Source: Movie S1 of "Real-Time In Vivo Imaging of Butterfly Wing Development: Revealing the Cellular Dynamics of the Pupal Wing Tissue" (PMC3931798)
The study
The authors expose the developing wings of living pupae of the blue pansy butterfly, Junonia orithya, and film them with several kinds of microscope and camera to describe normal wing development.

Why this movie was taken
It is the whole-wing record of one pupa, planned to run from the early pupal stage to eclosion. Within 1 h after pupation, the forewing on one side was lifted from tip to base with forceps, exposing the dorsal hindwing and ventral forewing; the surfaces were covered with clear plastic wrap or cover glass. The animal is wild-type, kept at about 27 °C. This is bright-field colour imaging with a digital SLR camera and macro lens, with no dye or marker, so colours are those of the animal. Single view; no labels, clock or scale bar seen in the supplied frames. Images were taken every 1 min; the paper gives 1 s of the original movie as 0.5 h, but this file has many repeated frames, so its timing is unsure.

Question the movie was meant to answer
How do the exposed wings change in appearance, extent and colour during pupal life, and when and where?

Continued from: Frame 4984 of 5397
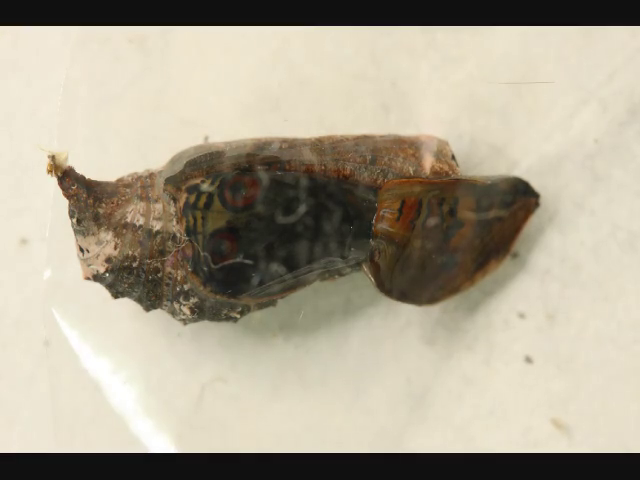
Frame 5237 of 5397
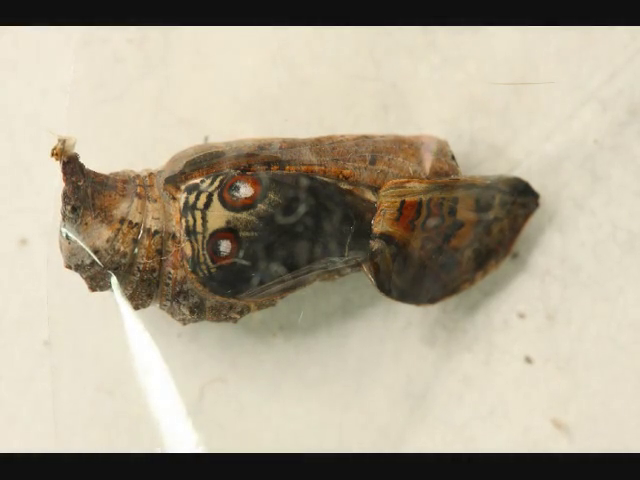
The insect is probably a pharate adult nearing eclosion, with air replacing fluid around its finished scales. Through most of the interval the wings only dim slightly, while pale abdominal patches turn grey-brown, perhaps as adult cuticle and scales darken beneath the pupal case. Then, over roughly frames 5194-5230, contrast returns in sequence: the forewing base and the abdominal rings first, then the hindwing's outer half. Its eyespots gain white centres and vivid red rings, cream tissue shows between crisp black lines, and the forewing bars sharpen.

This is too fast and too widespread for new pigment, and the background barely changes. In other butterflies, moulting fluid is resorbed before eclosion; scales in air scatter far more light, which makes pale ones look white. The returning cream and red were therefore hidden, not lost, although the red rings stay narrower than at their first appearance. Film glare beside the abdomen also shifts, so altered contact with the cover could help.

The abdomen changes posture, with its segment rings more distinct, suggesting muscular movement. The wings remain unexpanded, and the main dark field shows no blue, perhaps because it is still wet or pressed against the cover.

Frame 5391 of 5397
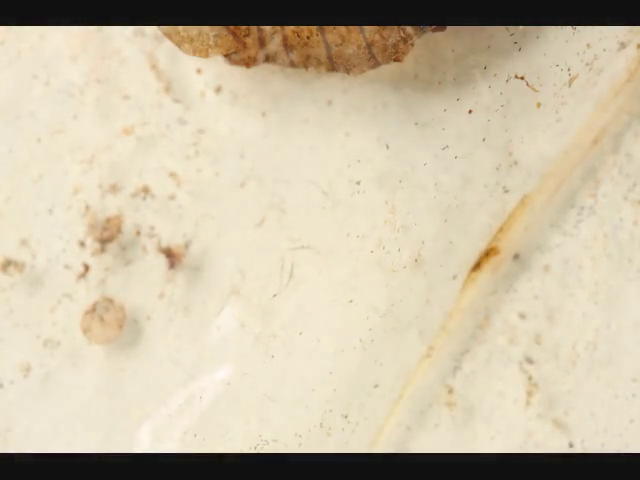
The insect has become an active adult, which supports the earlier reading of a pharate adult about to eclose. The patterned wings stay folded at first. Then, between frames 5266 and 5275, the pupa is gone and a patterned adult wing fills much of the view for a single sample: tan underside with orange and black elements toward its edge, over a greyish surface with black lines. It looks much larger than the forewing flap did, so wing expansion has probably begun, though the wing may also be nearer the lens and its edges are still bent or overlapping. The split in the case and the emergence itself fall between samples. In other butterflies the adult pumps haemolymph into the wing veins to unfold the wings.

From frame 5293 the adult's head lies at the edge of the view, with a compound eye, scaled palps, a bent antenna and slender legs. It shifts once, then holds one pose for many samples, either resting or repeated in the file, and leaves by 5383. The spiny, ringed structure opposite it is probably the shed pupal case, since its teeth and segment lines resemble the pupal abdomen. Rusty spots may be meconium and dark flecks shed scales, but neither is certain.

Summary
The exposed wings are living double sheets of epithelium supplied by haemolymph and tracheae, whose specialised cells build scales and later colour them. Background and film brightness cycle about every 705 frames; if that is daily, one frame is about 2 min and the pupa is filmed for about 7.4 days, close to the 7 days known for other butterflies (PMC6237780).

The pupal case tans early while the wings stay transparent (frames 1-738). From about 738 to 2130 the wings cloud, the hindwing contracts in brief pulses, and both wings readjust their margins. The hindwing then turns milky from about 1760, cream-yellow by 3257 and amber by 4005; scale growth is the probable cause, though no scale is resolved. The forewing lags.

Colour occupies roughly the last fifth. Hindwing eyespots redden from about 4150, a black spot appears near 4350, and black spreads over most of the wing by 4800, narrowing the red rings. Around 5194-5230 the pattern abruptly clears, probably as fluid gives way to air. The pupa is gone between 5266 and 5275, where a patterned adult wing is briefly seen; emergence falls between samples.

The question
Largely answered for hindwing colour: a long unpigmented phase, paling from the abdominal side toward the hinge, red before black, then final contrast. The ventral forewing follows later and less clearly, because film creases and local darkening interfere.

Extent is partly answered. The cuticle outline holds, but the tissue within it moves. The hindwing's veins slide by up to roughly 6% of its width around 1620-1920 while its sheet reaches the margin beside the abdomen. The forewing's ventral field stands inside a green rim, then spreads over it by about 2050 as peripheral tissue draws back from the cuticle. Adult expansion is only glimpsed in one sample.

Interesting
First, hindwing contraction pulses run from about 750 to 2130, with shifts up to 1.5% of wing length while the case stays still, and stop before strong whitening. A second pupa filmed closer shows similar vein pulses. Confidence that the wing itself deforms is high; the driver is unknown. Wing hearts pumping haemolymph have been proposed (PMC6237780). Recording every frame with haemolymph flow and a membrane dye would test this.

Second, the forewing margin appears to be remade: the ventral sheet re-expands while outer tissue is lost. Peripheral cell death is documented in this species (PMC13026668), but drying or wounding could add to the darkened edge. Confidence is moderate. Cell-death staining in exposed and covered wings would separate these.

Third, red and cream areas dim, then return within about 40 frames, too fast for synthesis. Fluid replaced by air around finished scales could explain it, and another pupa shows a similar abrupt clearing. Confidence is moderate, as film contact also changes. Reflectance spectra before and after, plus rewetting finished wings, would test it.

